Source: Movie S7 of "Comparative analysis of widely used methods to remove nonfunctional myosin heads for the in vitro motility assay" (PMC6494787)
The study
The authors use purified rabbit skeletal muscle proteins, with no cells, to test how ways of dealing with ATP-insensitive ("dead") myosin heads, and MgATP present while motors adsorb, affect actin filament motility.

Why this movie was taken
It is the no-MgATP incubation condition of a with/without pair. Motor fragments were adsorbed to trimethylchlorosilane (TMCS)-coated glass without affinity purification, blocking actin or MgATP during adsorption. The movie legend says HMM, but the figure it cites used myosin subfragment 1 (S1), so the fragment is probably S1. The bright objects are rhodamine-phalloidin-labelled actin; myosin is unlabelled. The assay solution contained 1 mM MgATP. Single greyscale fluorescence panel, 100 frames at 4.98 frames per second (about 20 s), 28.4 °C. Scale not stated for this movie; an earlier movie in the set is 133.3 x 133.3 µm.

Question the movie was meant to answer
Under this incubation condition, what fraction of the actin filaments move, and how fast, for comparison with motors adsorbed in the presence of MgATP?

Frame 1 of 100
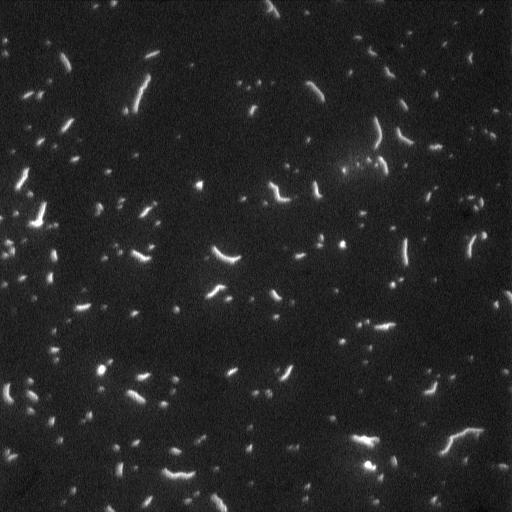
The filaments are held on a bed of unseen myosin fragments, probably S1, adsorbed to TMCS-coated glass. Normally MgATP releases a head from actin; the head hydrolyses it, rebinds, and strokes as it releases phosphate, so many heads together slide a filament pointed end first. A head that has lost its ATP response cannot let go and acts as a tether, loading the working heads, stalling filaments or breaking them. Here motors adsorbed without MgATP, and no affinity purification or blocking actin removed or masked dead heads. The test is whether 1 mM MgATP in the assay solution still drives sliding, in what fraction of filaments and how fast.

At this moment the surface has captured plenty of actin: rhodamine-phalloidin filaments lie sharply in focus along their lengths, as expected if myosin holds them close to the glass. Several bend tightly, including an S-like one near the centre, more sharply than thermal bending of such stiff polymers would readily explain, so heads probably pin them at several points. Many others are short pieces or dots, perhaps severed by motors pulling against tethers, though pipetting also shears actin. One frame cannot separate sliding from stalled filaments; displacement in later frames will.

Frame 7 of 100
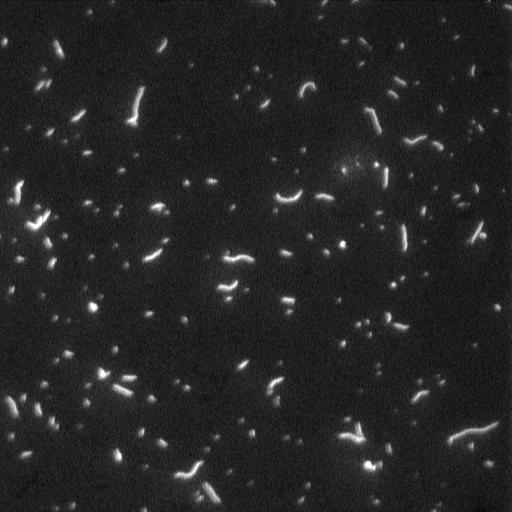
Most of the filaments are sliding, so enough ATP-responsive heads stayed active on this surface despite adsorption without MgATP. In about 1.2 s many advance along their own axes, in different directions, which rules out bulk flow or stage drift. The clearest runs are roughly 3 µm/s across this 133 µm field.

The bends need rereading: the S-like central filament's tail slides down into its bend while its front curves away, so the shape records the path rather than fixed pinning. Heads probably steer the free tip as they capture it, and the body follows. A filament near the top hooks its leading end round in the same way.

Some actin is hindered. One rod at left shortens into a compact bright body, probably because its front snagged while heads behind kept pushing. Right of centre, one rod becomes two pieces, by severing or by two overlapping filaments parting. A few bright bodies stay put, possibly tethered aggregates.

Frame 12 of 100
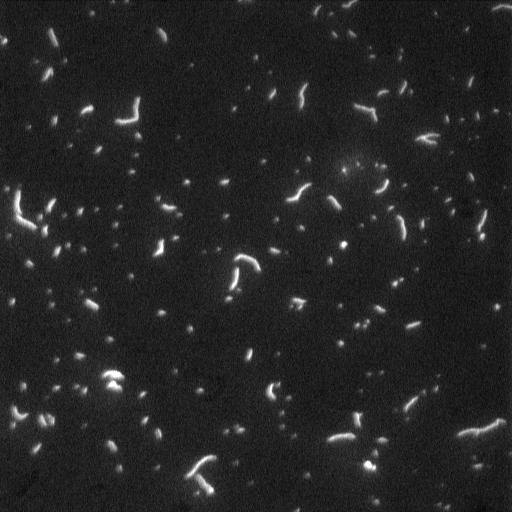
The surviving heads keep sliding the actin, and their steering looks tolerant of sharp turns. In about 1 s the upper-left filament's front runs out leftward while its tail slides into the corner by a similar distance, about 3 µm at each end, and its length stays near 10.5 µm. Matching advance at both ends means heads along its length are moving it without a measurable hold-up at the bend.

The snag reading needs softening: both compact bodies at left reopened, one into a short rod, so any hold was brief. These filaments may have doubled back, with heads capturing the turned front and pulling the body through. A neighbouring rod now compacts in turn.

Right of centre, two filaments meet and form a fork by overlap, while an overlapping pair near the bottom separates into two sliding filaments. Such crossings can mimic branching or severing. The brightest body near the bottom and some dots stay put, consistent with dead-head tethering or aggregation, but these frames cannot tell which.

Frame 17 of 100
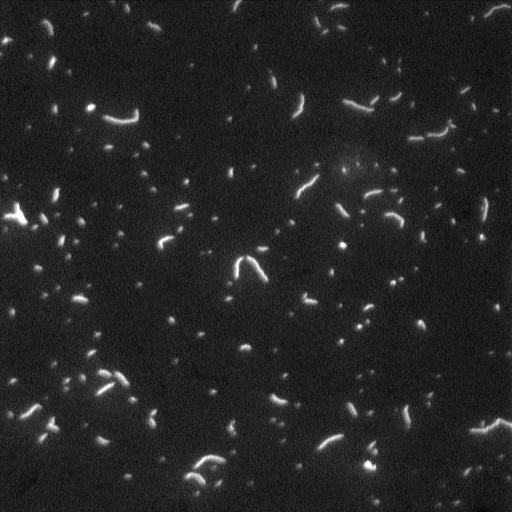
One short filament at upper left has stalled while its neighbours keep pace. It had been sliding as a rod, but its leading end stops and over about 0.6 s its tail gathers in, leaving a compact bright body that stays put. No second filament has reached it, so a snagged tip, perhaps on a dead head or surface aggregate, or a tight coil would fit. The long filament beside it is still sliding toward it.

Elsewhere the working heads propel even the shortest pieces: dot-like fragments in the lower left and centre make steady, directed runs at roughly 2-3 µm/s. Longer filaments move similarly, so few heads seem to suffice, and a small spot is not by itself evidence of tethering.

Filament polarity, rather than how the heads lie on the glass, probably sets direction: the two filaments of the right-hand fork part in opposite directions, confirming overlap, as do the bottom pair. The central filament clears its arch and straightens, while a second follows nearly the same track. At lower left, the upper compact body resolves into two rods, favouring overlap. At the left edge, two arms shorten as a third emerges, probably another crossing. The brightest body near the bottom and a bright dot right of centre remain held.

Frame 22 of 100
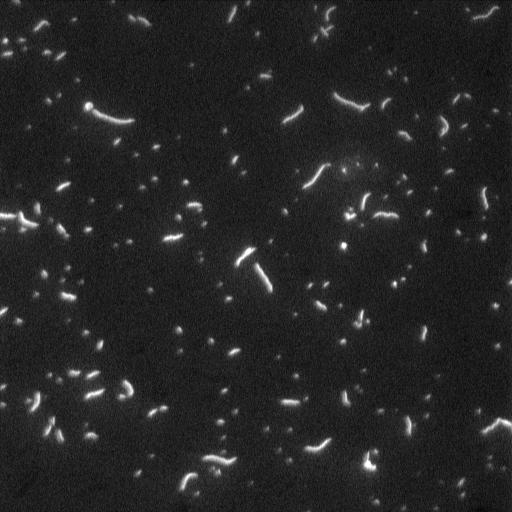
The working heads still slide most of the actin at an undiminished rate, about 3 µm/s for the filament that cleared the central arch. At lower right, a filament feeds its tail toward a kink that stays in place, so heads evidently keep the body on the path its tip took.

That path does not bind other filaments: the second central filament leaves the arch at its apex and heads the opposite way up from the first, so shared guidance by the same heads looks doubtful. A short rod slides onto it from the right and merges with it, a crossing. At the left edge, the three-armed body has split into two filaments, supporting a crossing.

The stalled upper-left body has not moved, and the long filament's tip has just reached it. At lower left, a short rod slid up to a stationary dot and its front has stopped there, a possible snag. Right of centre, another rod's leading end barely advances while its tail keeps arriving, compacting it. Earlier compact bodies reopened, so later frames must show whether these are held. The brightest bottom body stays put as a short filament runs onto it.

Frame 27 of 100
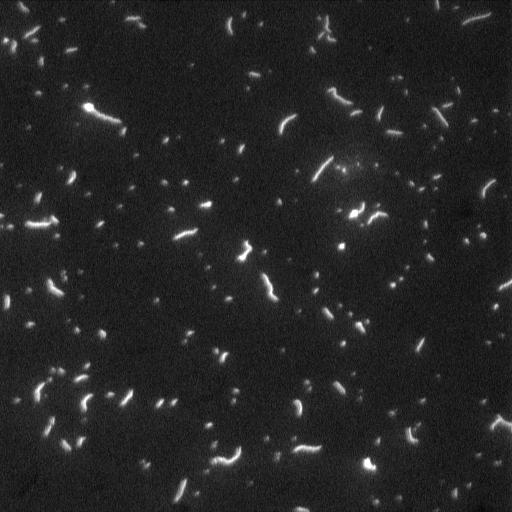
The heads are carrying the long upper-left filament onto the stalled short one without slowing it. Its tail keeps coming in at about 3 µm/s while its front is lost in the bright body, which brightens as the two overlap. The front has had about 1 s to cross a body some 3-4 µm wide, so its disappearance needs no jam: at this speed it should only now be reaching the far side. The body itself stays where it was before contact.

At lower left, a rod about 4 µm long, its front against a stationary dot, has not moved at either end for about 1 s. This is a clear hold on an elongated filament; a dead head or an aggregate at the dot would both fit.

The upper central filament shows why brightness needs caution: it becomes a short bright rod, then extends a new arm at a sharp angle, just after a short rod ran onto it, so part of the brightness is probably overlap and the arm a turning front. The compact body right of centre has not reopened, but another filament has slid onto it, so its fate is unclear. Near the upper right, a short piece leaves a long filament's tail and travels its own way, more likely a crossing than severing. Most other filaments keep sliding.

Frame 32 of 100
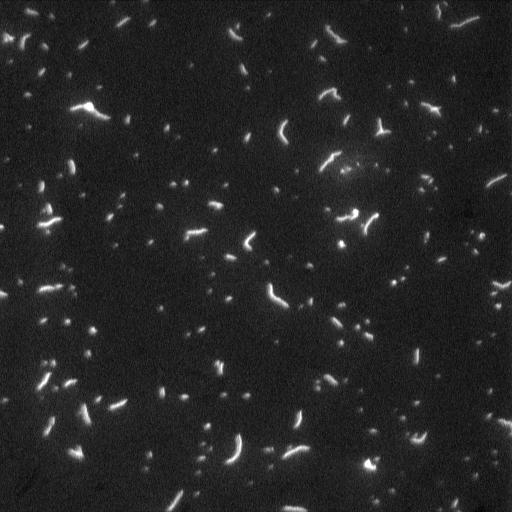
The working heads have driven the long upper-left filament right across the stalled one. Its front emerges leftward from the bright body and runs on, while its tail comes in at about 3 µm/s. Its full length is still near 10.5 µm, the same as before it met the body, so no actin is piling up. A held filament is evidently no barrier to one sliding over or past it, and the held one stays put.

The tether candidate right of centre also opens, extending a rod leftward as its upper arm retracts, perhaps because one filament has crossed it. At lower left, another filament compacts and re-extends within 1 s. Not every hold is so brief: the short lower-left rod with its front against a stationary dot has now been still for about 2 s.

Near the centre, a short piece parts from a curved filament and moves off leftward. A similar short rod, also moving left, ran onto that filament about 2 s earlier, so this is best read as the end of a crossing rather than severing. The bright dot right of centre and brightest bottom body remain held.

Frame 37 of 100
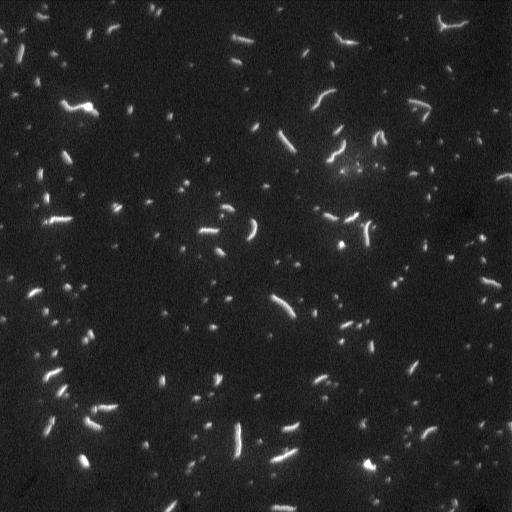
The long upper-left filament keeps sliding over the stalled short one: its tail nears the bright body and its far arm lengthens at about the same rate, close to 3 µm/s. The body neither moves nor fades, as expected if it is separate actin held beneath the passing filament.

Right of centre, my tether candidate has separated into two rods. Since a second filament had joined it, parting of overlapped filaments is the simplest explanation, though severing is possible; any hold was temporary.

Two curved filaments near the centre straighten as they slide at about the same rate. The short rod at lower left, its front against a stationary dot, has now been still for about 3 s, the clearest hold on an elongated filament so far. Most other lasting holds are on dots: several, including one just left of the lower central filament, stay put while similar dots glide. A single dead head could probably arrest a short piece pulled by few working heads, but small aggregates would look alike.

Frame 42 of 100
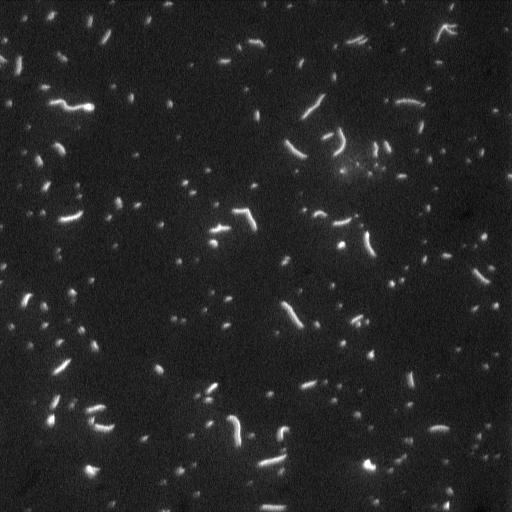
The working heads draw the tail of the long upper-left filament onto the stalled short one at a steady pace. The tail disappears into the bright body, yet the front runs on at about 3 µm/s. Nothing needs to be paying out: the tail is simply crossing the held body, as the front did earlier.

The held rod at lower left changes for the first time in over 3 s: its tail moves in to its front and it becomes a compact body against the same dot. Heads behind are therefore still pushing, or the rod is turning, while the front stays caught. A short rod right of centre, lower in the field, also gathers into a compact body, a new candidate for a hold.

Polarity helps settle two other shapes. Right of centre, both arms of an inverted V slide away from its apex. In one filament, one arm should feed toward the bend, so these are two filaments. The upper-right hook parts into pieces running in different directions, whereas severed pieces should follow one track; overlap fits better. Near the centre, two filaments meet to form a chevron that could pass for a kink. The brightest bottom body and the dot right of centre remain held.

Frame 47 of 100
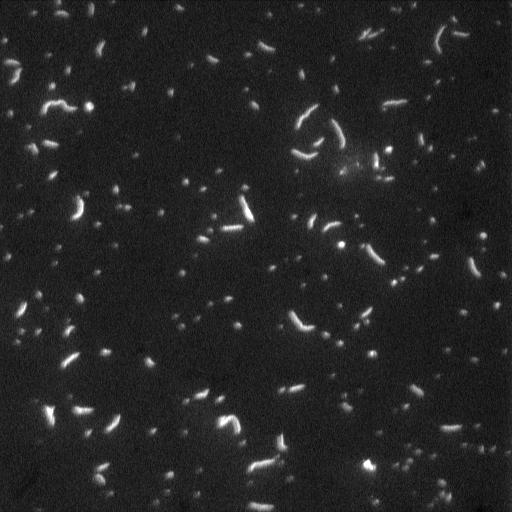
The long upper-left filament has slid clear of the stalled short one. Its tail leaves a visible gap, the bright body stays put, and the filament's length is still near 10.5 µm after sliding on at about 3 µm/s. Working heads evidently carried it over held actin without capture or delay.

A new hold begins right of the upper centre, where a short rod gathers into a compact body and stays put for about 0.6 s. The compact body lower down on the right also stays still. At lower left, another filament slides down onto the body held at its dot, so the two can no longer be told apart.

The central chevron collapses into one bright rod as both arms feed into its apex. One polar filament would feed one arm in and the other out, so two filaments sliding over each other fits better. The upper-right hook's pieces are now fully apart, again favouring overlap. The lower central filament steers its front through a bend while its tail keeps pace. The bright dot right of centre and brightest bottom body remain held.

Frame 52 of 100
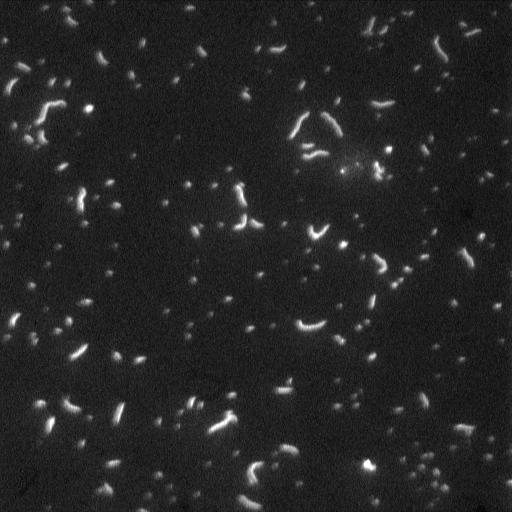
The working heads show no rundown after about 10 s: the lower central filament's tail and front each advance at about 3 µm/s, and its body follows the bend its tip made.

The central rod formed by the collapsed chevron now parts, one piece moving up and a shorter one down and rightward, supporting two overlapped filaments moving in opposite directions. The bright arch near the bottom behaves differently: its right arm feeds into the apex while its left arm lengthens, as expected of one polar filament drawn round a tight turn, though a short piece that ran onto its front thickens the apex. At lower left, one filament leaves upward from the body at the stationary dot while another stays there, so the rod held since about 4 s may have just escaped.

Right of centre, a filament's front hooks back as its tail keeps arriving, a new snag-or-turn case. The compact body right of the upper centre has now been still for over 1 s, and the one lower on the right for about 2 s. The brightest bottom body, the dot right of centre and the upper-left body remain held.

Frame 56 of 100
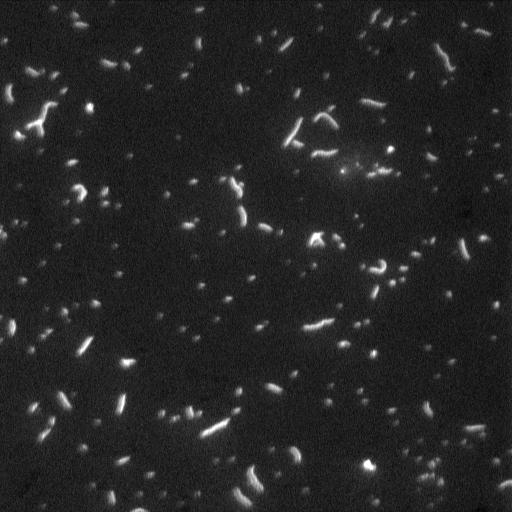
The dot right of centre, held since the movie began, now gives up part of its actin. It elongates and a short piece slides off, leaving a dimmer spot at the same place. It was therefore at least two pieces, or one that broke, and only the remainder is still held. A second hold ends at lower left, where a filament draws out from the stationary dot and starts to leave it behind.

The heads carry one filament round a hairpin, resolving the snag-or-turn case right of centre: its front runs on leftward at about 3 µm/s while its tail enters the bend. Heads probably capture the turned tip and draw the flexible body after it without a lasting hold.

The bright arch near the bottom has straightened as one filament, and the short piece that had run onto it leaves the other way, as a crossing would. The V right of centre gains legs below its apex as its upper arms shorten, as two crossing filaments would.

At lower left, two short pieces meet and brighten together; at upper left, the long filament makes a fork with a neighbour, probably another crossing. The upper-left body and brightest bottom body remain held.

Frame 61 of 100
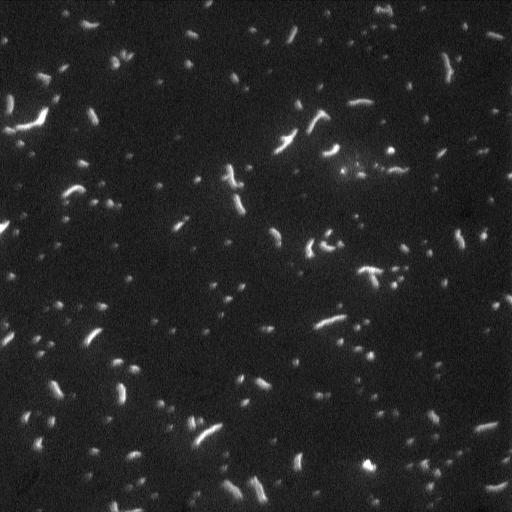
The working heads now move the short upper-left filament that had been held for about 8 s. The compact body opens within about 0.6 s into a short rod and begins to slide, and no arriving filament explains it. The same filament thus slid, stopped, stayed compact while a longer one passed over it, and slid again, so its hold was reversible. Release of a dead head, a tether breaking, or heads capturing a freed tip would all fit, and the frames cannot distinguish them.

Elsewhere sliding stays brisk. Above and right of centre, an arched filament feeds one arm into its bend as the other lengthens, both ends advancing at about 3.5 µm/s, as expected of one polar filament. The V right of centre parts into two pieces, and the merged lower-left pair separates, supporting overlap. The lower-left rod is now clear of its stationary dot. The hairpin filament straightens as another filament runs up to it, making a T. The brightest bottom body, the dim remainder of the dot right of centre and the compact body right of the upper centre remain held.

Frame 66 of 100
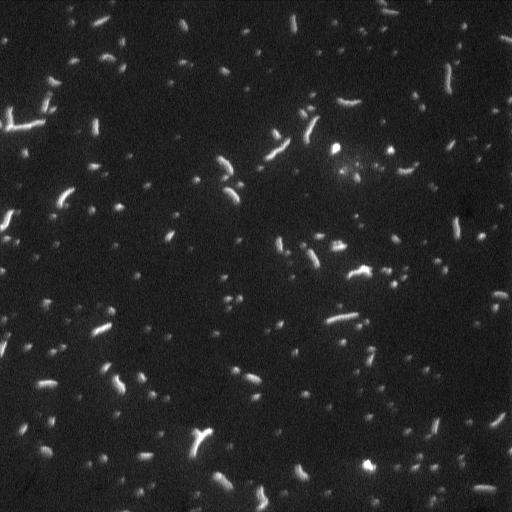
The working heads drive one short filament into a clear stall while its neighbours keep pace. Above and right of centre, a curved rod's leading end stops and its tail gathers into it over about 0.4-0.6 s, leaving a compact bright body that then stays put. No second filament arrives, so a snagged tip, perhaps on a dead head or surface aggregate, is the better explanation than overlap here, though a tight coil remains possible. The recently reopened upper-left body shows such a hold can end, and so does another on the right: the compact body low in that region, still since about 8 s, lengthens into a rod.

Just beside the new stall, the arched filament's short arm clears the bend and the filament straightens, supporting one polar filament following its tip. In the neighbouring fork, a short piece leaves while the longer rod keeps its length, favouring overlap over severing. At upper left, a short rod likewise parts from the long filament's corner.

Moving actin across the field still slides at a median near 2.9 µm/s, so there is no rundown. The brightest bottom body, the dim remainder of the dot right of centre and the compact body right of the upper centre remain held.

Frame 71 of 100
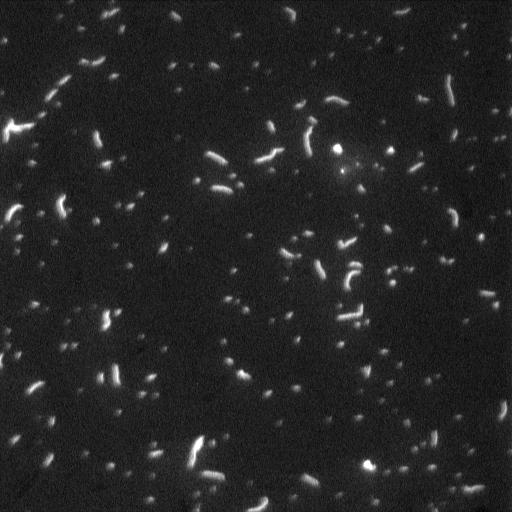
The heads steer one filament right of centre through a nearly square turn. Its tip swings upward while its tail advances at about 3 µm/s. The new arm accounts for roughly the length lost from the straight part, as expected when heads capture a turned tip and draw the body after it without a lasting hold.

The stall above and right of centre persists: the compact body has rounded up and re-extends no arm, although neighbours keep sliding. This strengthens the snagged-tip reading, but neither a dead head nor a tight coil is excluded. The reopened body lower on the right, by contrast, slides away as a short rod.

In the lower fork, the short arm merges into the rod and a small piece then emerges on its other side, so crossing is the best explanation. Right of centre, the thick-ended arched body parts into two curved pieces, by overlap or possibly severing. Above it a compact body opens into a V whose corner sits where the remainder of the long-held dot lay, so a filament may be passing over that remainder. The brightest bottom body and the compact body right of the upper centre remain held.

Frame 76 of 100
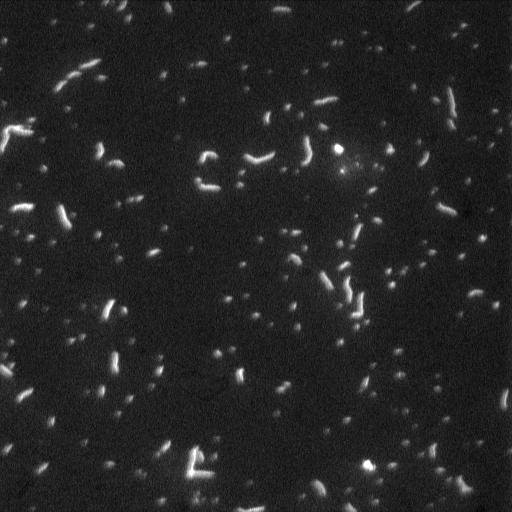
The working heads finish drawing the square-turning filament right of centre round its corner: its upper arm lengthens and its tail comes in by similar amounts, about 3 µm in 1 s. The turn caused no measurable hold. A short filament below centre goes further, compacting to a bright body and reopening as a rod at a new angle within 1 s, with no partner leaving; a tight turn probably explains it.

By contrast, the snagged body above and right of centre stays compact for a second full interval, so its hold outlasts an ordinary turn. Still, a dead head cannot be told from a surface aggregate or stable coil. A second compact body lies still nearby, right of the upper centre, where it has been for over 6 s.

The V right of centre was a rod sliding off a small stationary piece, not one body unfolding; the piece is the remainder of the dot held there since the start. The two curved pieces beneath it diverge, favouring overlap. At bottom left, two filaments meet as an L, probably a crossing. The brightest bottom body remains held.

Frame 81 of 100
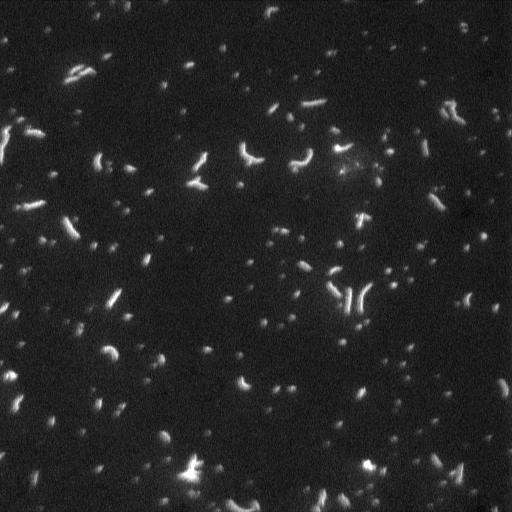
The working heads draw actin back out of the clearest snag above and right of centre. Its compact body, immobile for over 2 s, extends an arm toward the right edge by roughly 3-4 µm within 1 s, with no filament seen arriving. That makes a stable coil or permanent dead-head tether less likely; a temporary hold or slow turn fits better. The bright base has not moved off, so release is incomplete. The other compact body nearby, held since about 9 s, also yields: a short piece slides off it and the dimmer rest stays put.

Close by, a curved filament advances at about 3-3.5 µm/s at both ends, again without rundown. The square-turning filament has cleared its corner and straightened.

At the left edge, the bent pair becomes two filaments sliding apart, and the upper-left row of pieces slides past one another, both favouring overlap over severing. At bottom left, the L's arms shorten into a bright junction as a new arm emerges, probably several crossing filaments. The brightest bottom body and the dim remainder of the dot right of centre remain held.

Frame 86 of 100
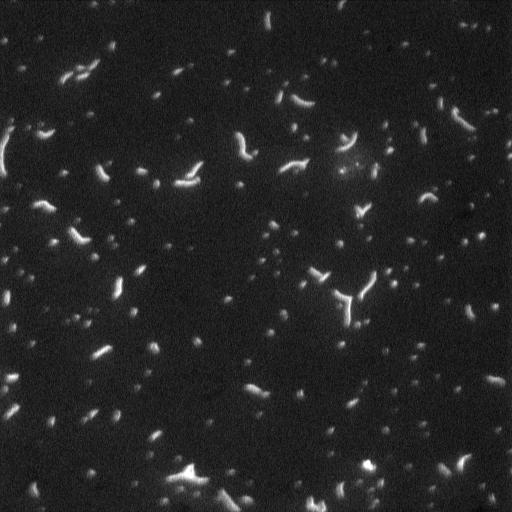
The working heads finish opening the snag above and right of centre: the bright base thins as the arm lengthens, leaving a curved filament, while a short piece runs onto it from above. The compact body was therefore mostly gathered or tightly turned actin, not a separate aggregate. Its rear end has barely moved, so I cannot tell whether a weak hold remains or stored length is still paying out.

Steering continues without delay elsewhere. At left, a filament's front turns rightward and runs on as its tail follows, at about 3 µm/s.

Right of centre, three independently sliding rods now resemble a Y: one runs onto another's tail while the third moves off upward, so this is no true branch. Near the bottom, the large bright body extends arms both left and right as its upright arm shortens, which needs at least two filaments sliding over its bright centre. The compact bright body to its right does not move, nor do several isolated dots, so persistent holds remain confined mainly to small objects.

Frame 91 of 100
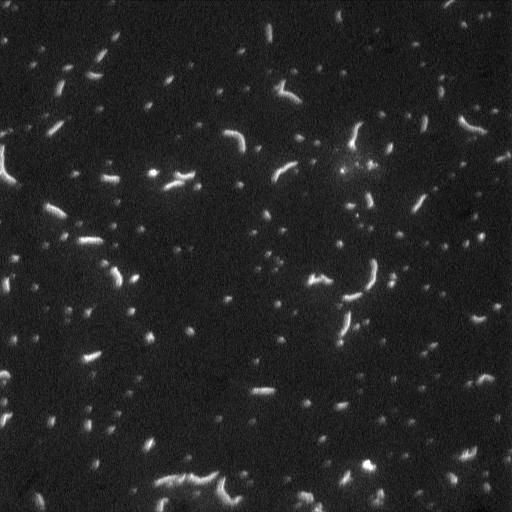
The working heads have released the snagged filament above and right of centre: its rear now leaves the site and its front runs on, at roughly 3 µm/s, and it leaves no bright remnant. The temporary-hold reading stands, and a permanent dead-head tether here is excluded, though a brief snag and a slow coil still look alike.

Overlap explains several other shapes. The Y right of centre separates into three rods. The large bottom body draws out into two wavy filaments end to end and its bright centre disappears, so no held aggregate lay beneath. The upper-left row also disperses.

At left, two small pieces meet and merge into one bright dot within 1 s; brightness alone therefore does not mark a tether. Below them, a bent filament straightens as both ends move at about 3.5 µm/s, with no rundown.

The compact bottom body, the dim remainder of the dot right of centre and several isolated dots remain held.

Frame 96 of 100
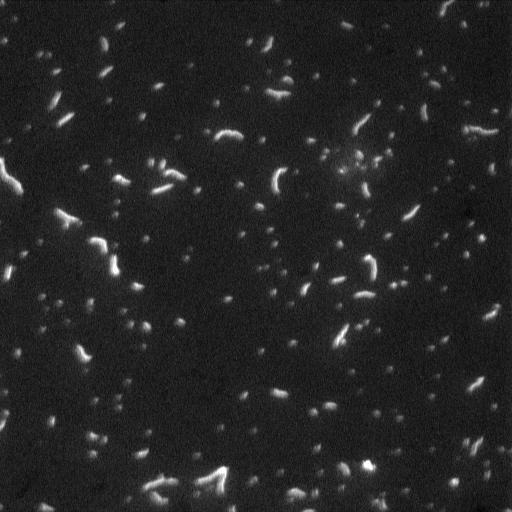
The heads are still sliding most of the actin at full pace near the movie's end. The once-snagged filament above and right of centre advances at about 3-3.5 µm/s, so its earlier hold left no lasting effect. A filament at left turns its front downward as its tail follows.

The merged bright dot at left separates into two pieces, confirming a transient overlap. Near the lower centre, what looked like one straight rod parts into a short piece moving left and a longer rod moving right. A short piece, also moving left, had run onto that rod about 1 s earlier, so this is the end of a crossing, not severing. The zigzag body right of centre likewise parts into two rods.

The compact bottom body, the dim remainder of the dot right of centre and several small dots remain held, from dead heads or aggregation. This movie alone cannot say whether adsorption conditions changed that fraction.

